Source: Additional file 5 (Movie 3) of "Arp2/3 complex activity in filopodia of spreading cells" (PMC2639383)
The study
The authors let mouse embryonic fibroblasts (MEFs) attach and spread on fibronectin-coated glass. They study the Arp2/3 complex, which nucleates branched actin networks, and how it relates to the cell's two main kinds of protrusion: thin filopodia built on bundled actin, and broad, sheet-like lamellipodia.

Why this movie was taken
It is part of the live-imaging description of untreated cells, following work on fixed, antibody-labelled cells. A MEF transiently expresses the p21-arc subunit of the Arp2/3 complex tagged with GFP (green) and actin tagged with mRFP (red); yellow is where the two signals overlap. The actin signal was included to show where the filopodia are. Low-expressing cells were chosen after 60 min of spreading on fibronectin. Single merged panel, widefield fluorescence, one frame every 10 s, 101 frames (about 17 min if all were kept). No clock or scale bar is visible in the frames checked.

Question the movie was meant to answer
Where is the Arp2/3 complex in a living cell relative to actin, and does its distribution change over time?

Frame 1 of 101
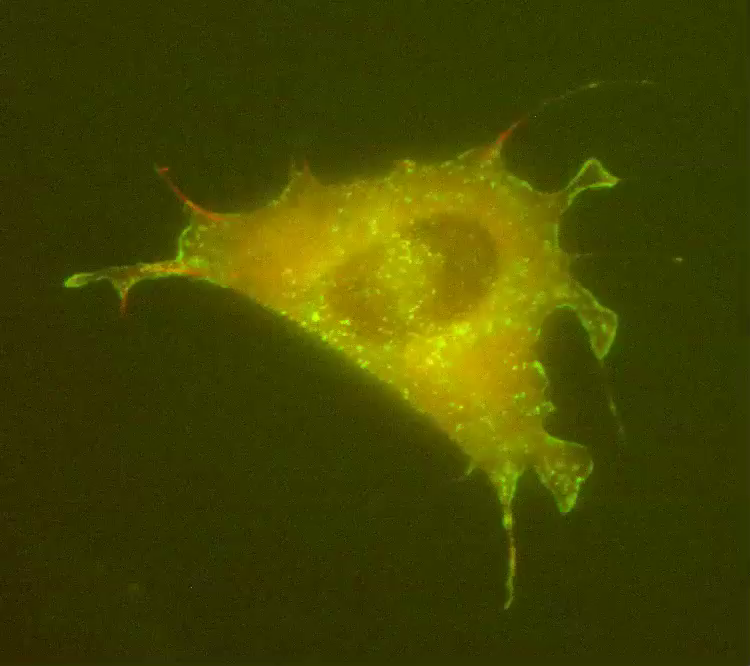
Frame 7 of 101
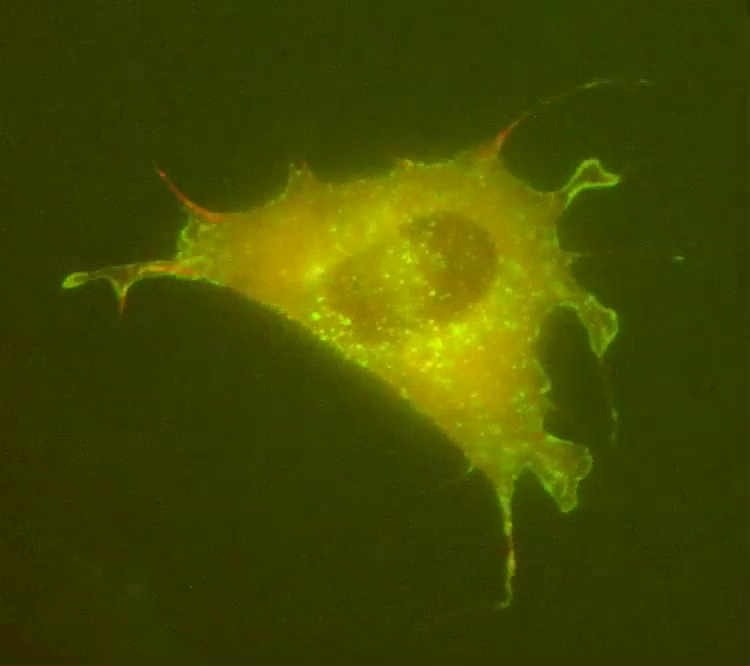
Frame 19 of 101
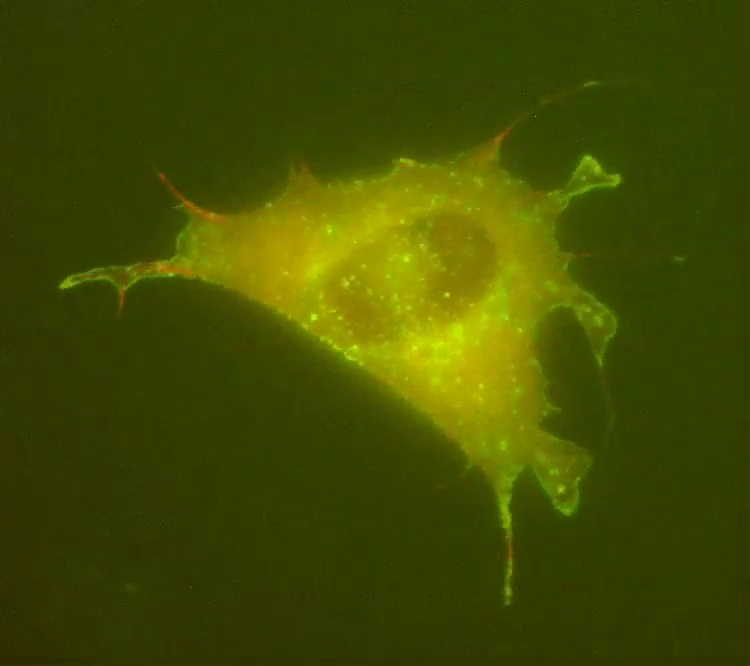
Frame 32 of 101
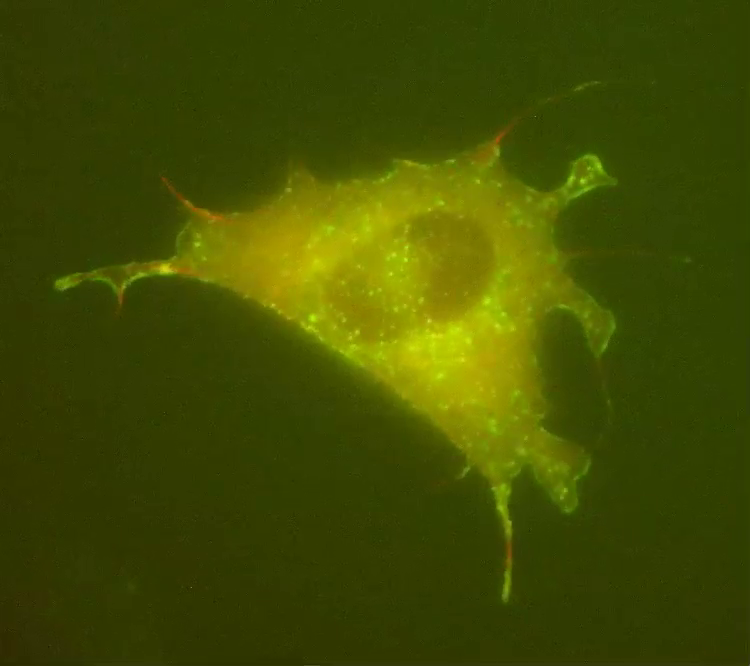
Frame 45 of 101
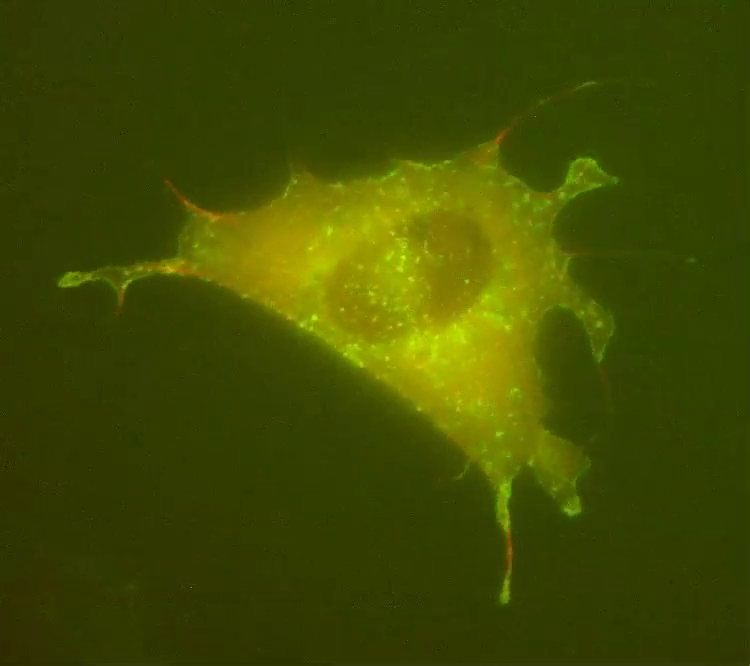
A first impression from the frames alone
Arp2/3 patches recur on the outer shaft of one filopodium and slide toward the cell. Frames and notes: p21-arc patches brighten on the outer half of an otherwise thin actin bundle and then move inward. This happens at about frames 10-26, 43-50 and 61-97, and a new patch appears near the earlier starting zone. Established knowledge: filopodia are mainly parallel bundles with rearward actin flow, and Arp2/3 is usually associated with branched networks. Inference: a preferred shaft site may repeatedly nucleate or capture a small branched patch that flow or a motor then carries inward. Return to the same zone suggests a local landmark, such as an adhesion or membrane swelling, rather than random binding. The alternative is vesicles or membrane beads carrying soluble GFP.

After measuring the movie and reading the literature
Arp2/3 patches reappear on one filopodium shaft
On one long filopodium of one mouse fibroblast, patches of the actin-branching Arp2/3 complex brightened three times within about 1 µm of each other and all three then moved roughly 1.5–2 µm toward the cell together with extra actin; why they start there and what moves them is untested.

A filopodium is usually pictured as a bundle of parallel actin filaments, whereas Arp2/3 builds branched networks such as lamellipodia. The first reader saw Arp2/3 patches return to one zone of a filopodium and slide inward, and proposed a local landmark.

The untested and adverse points come first. This is one filopodium in one cell, with three new starts. No membrane, adhesion or inhibitor data exist for it. A bend is not a fixed landmark: the point of greatest bending drifts inward, and curvature at the start zone scarcely follows Arp2/3 there. Simple carriage by bundle flow is also not supported: actin texture moved at 0.08–0.28 µm/min, slower than most patches, although a control showed that static texture can hide weak flow. None of four other protrusions repeated a site.

What is seen is solid. The patches stand far above background in the authors' enlarged movie, and the main movie shows the same pattern despite compression. After drift correction, 3 of 3 strong new patches start within 0.7–1 µm (1.3 µm uncorrected), near frames 13, 31 and 57, and move inward at about 1.3, 0.6 and 0.6 µm/min; the last slows to 0.2. The zone empties almost fully between the second and third, but only partly between the first and second. Chance clustering has p about 0.005–0.016, chosen after looking, so I give a special site about even odds. Some patches pause, brightness can jump outward, and none restarts strongly after about frame 85.

Actin rises and travels with Arp2/3. The patch ratio (about 1.35) resembles the nearby lamellipodial lobe (about 1.2–1.3), not cytoplasm (about 0.8) or inner shaft (about 0.4). This argues against a soluble-GFP bead, and steady shaft width argues against focus. A small branched patch is the best reading, but a moving actin-coated vesicle remains possible. Cause and motor are inference.

Much is in the source. Figure 4 shows this filopodium, Additional file 6 marks these patches, and the abstract reports dynamic, two-way puncta as possible lamellipodial regions. Figure 5 shows patches over non-adhesive stripes, which disfavours adhesion as a general requirement, although the authors mention vinculin overlap at bends. What remains new is modest: a repeated start zone and speeds, in one filopodium.

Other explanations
1. Membrane bead or swelling with soluble GFP (about 15%). Against: GFP/RFP is not cytoplasm-like. For or neutral: GFP cross-section is slightly wider, 9.8 px against 8–9, RFP unchanged at 9.4; a two-protein ratio is not a volume marker.
2. Arp2/3-bearing vesicle or endocytic patch with an actin coat, moved by a motor (about 20%). For: patches outpace the bundle texture, pause, and green spots abound in the cytoplasm. Against: elongated, splitting, actin-rich. Not excluded.
3. Focus change (under 5%). Against: inner-shaft width and brightness do not follow the patches; two patches on the shaft change independently.
4. Drift or compression as the whole cause (under 5%). Inward movement remains with either drift estimate; drift did inflate the raw travel.
5. Chance clustering of starts (about 50% for the special-site claim): 3 starts, one filopodium, picked after looking; 0 of 4 other protrusions repeated a site.
6. Bend as trigger (about 15%): weakened by; the patch may itself distort the shaft.

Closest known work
Nearest: PMC2639383 (opened, the source): same filopodium and patches, actin co-enrichment, two-way movement, lamellipodium-like reading. Left as new: three starts within about 1 µm, inward speeds, and patches outpacing bundle texture, in one filopodium.
PMC5651867 (opened, passages): Arp2/3 at discrete shaft points in myosin-X-induced COS7 filopodia; the described movement is toward the tip during growth; no repeated shaft site in the passages read.
PMC4167701 (opened, passages): cycles of lamellipodia advancing from the base along filopodial shafts, with integrin imaged; no separate Arp2/3 patches in the passages read.
PMC8185649 and PMC2538570 (abstracts only): WAVE complex at saddle curvature; Arp2/3 networks forming bundles in vitro.

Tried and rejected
My earlier claim that patches form at a fixed bend: withdrawn after a check. Passive bundle flow as the demonstrated carrier: not supported. Main-movie kymograph alone: stepped by compression. Phase correlation for drift: inconsistent, fixed pixels dominate, replaced by filtered registration. One-sided width: replaced by two-sided masked width. Raw lag correlation: outer shaft inconsistent and off-filament strip weak; replaced by the drift-corrected version with a moving-texture control. Literature: eight searches, of titles and abstracts; no report of recurring shaft start sites found, which is weak evidence of absence.

